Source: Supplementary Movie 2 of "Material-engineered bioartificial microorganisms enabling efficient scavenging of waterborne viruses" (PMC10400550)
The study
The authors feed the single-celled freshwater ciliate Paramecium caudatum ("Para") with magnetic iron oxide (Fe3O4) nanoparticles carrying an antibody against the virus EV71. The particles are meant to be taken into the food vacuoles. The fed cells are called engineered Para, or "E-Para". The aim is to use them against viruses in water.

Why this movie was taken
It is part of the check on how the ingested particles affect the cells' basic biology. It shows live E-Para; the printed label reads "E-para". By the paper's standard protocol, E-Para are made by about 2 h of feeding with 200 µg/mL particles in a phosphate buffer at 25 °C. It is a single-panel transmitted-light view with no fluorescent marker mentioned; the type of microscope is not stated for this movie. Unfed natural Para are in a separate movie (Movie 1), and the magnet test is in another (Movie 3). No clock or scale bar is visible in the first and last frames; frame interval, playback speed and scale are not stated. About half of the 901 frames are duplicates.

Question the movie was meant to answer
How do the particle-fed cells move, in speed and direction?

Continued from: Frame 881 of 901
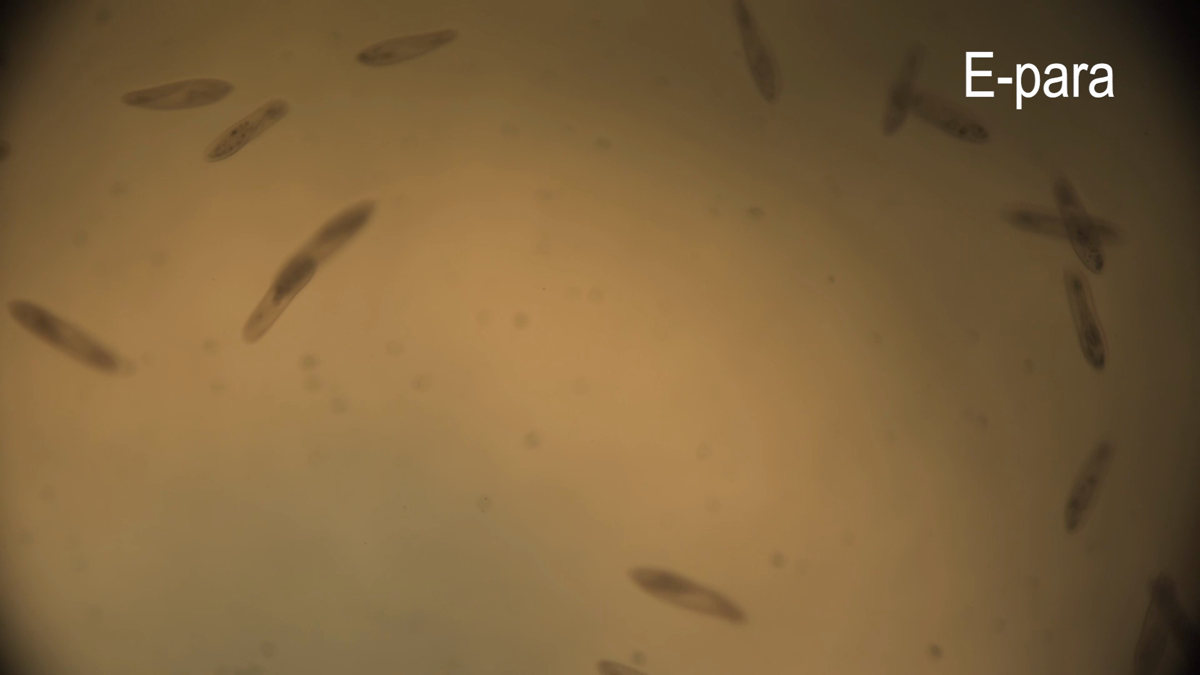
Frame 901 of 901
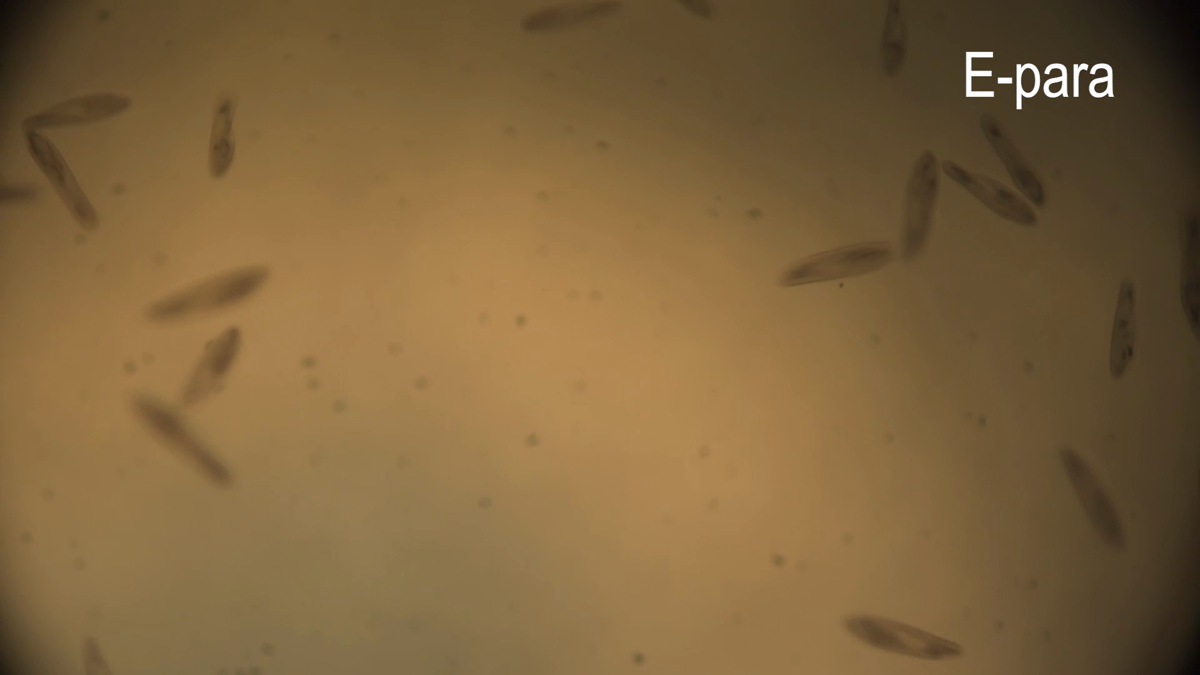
The particle-fed cells end the movie still cruising and steering, with no loss of propulsion. One upper-right cell pivots about 110° counterclockwise, mostly in the first half of the interval with little travel, then descends about two-thirds of a body length with its former left end leading. It had come down into view with its other end in front, so one of the two legs was probably swum backward; this fits an avoidance-type swivel, although its front is unresolved.

The long outline near the left separates, confirming two cells. The lower one shows dark bodies, probably vacuoles, in its trailing half, then slows and shortens by tipping as a descending cell nears; contact is unresolved. The focal plane shifts during this interval, as the stationary specks sharpen, so changes in cell blur here do not report swimming depth. The granule-rich cell swings another 45° counterclockwise, mainly with its upper end. Cells crossing at the right separate freely.

Unobstructed cruisers cover about 1.5 lengths per 20 frames on mixed headings. Overall, loaded cells swim, turn and reverse without shared direction or lasting sticking, but absolute speed needs a scale and a known frame interval.

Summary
Particle-fed Paramecium swim by dynein-driven ciliary beating. From other work, calcium entry reverses the beat, and its removal restores forward swimming (PMC8208649). Only frame numbers give time here. The loaded cells began slender and intact (frame 1), then cruised on mixed headings at typically 0.7–0.9 body length per 12 frames from start to end; the fastest reached about 1.8 per 19. They entered and left on all sides, so their number rose and fell through traffic.

Steering interrupted these runs. Several cells clearly backed up, swung their front and swam on: one at 145–205, probably the same cell again at 237–281, and others at 271–319, 345–385, 713–753 and 833–881. They backed about 0.5–1.2 body lengths and swung about 95–190°. Others turned without backing (205–237, 385–425) or made very long swivels of about 235–250° after a shorter rearward shift (before 365, 421–467). Crossing cells repeatedly separated, which argues against lasting adhesion. Dark inclusions rode inside moving cells, but contrast alone cannot prove they hold iron oxide. Cilia, calcium and helical rotation were not resolved.

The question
The movie answers this well for direction and relative pace. Cells swim on varied headings with no common drift, in straight or gently curved runs broken by turns and avoidance reactions. Pace shows no decline through 901. In the paper's magnet movie (Movie 3), E-Para gather beside the magnet, so the even scatter here fits cells swimming without an imposed pull.

Against the unfed Para of Movie 1, measured the same way, E-Para in straight runs are slightly slower at most: about 0.8 against 0.95 body length per 12 frames, with overlapping uncertainty. The clearer difference is that they turn less often. About 8% of 12-frame steps turn more than 30°, against 34% in unfed cells, and fewer steps are slow (9% against 22%), so their overall median pace is higher (0.78 against 0.62). With one movie of each, frame intervals not stated and possible differences in culture or crowding, loading is only one explanation. Absolute speed cannot be given without scale and timing.

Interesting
First, loaded cells reverse without a visible obstacle (145–177, 237–257, 345–367), and once beside another cell (833). From other work, spontaneous avoidance reactions are common and contact seldom triggers them (PMC10206458). I am confident of the reversals, less so of their triggers. High-speed tracking of fed and unfed cells, plus *pawn* mutants lacking functional ciliary calcium currents, would test calcium's role.

Second, the lower turning rate of E-Para than of unfed cells could mean quieter calcium signalling after feeding in phosphate buffer, less crowding or mechanical disturbance, or an effect of the load. I am fairly sure of the difference between these two movies, not of its cause. Replicates, with unfed cells held in the same buffer for the same time, would separate these.

Third, dark bodies often lie near cell ends, and one cell kept its body trailing (397–489). Unfed cells in Movie 1 also have dark end bodies, so these are probably often crystals or ordinary vacuoles rather than cargo. I am confident of the location but not the identity. Labelled particles, polarised light and electron microscopy could identify them, and single-cell iron measurement after tracking would test whether load predicts pace.

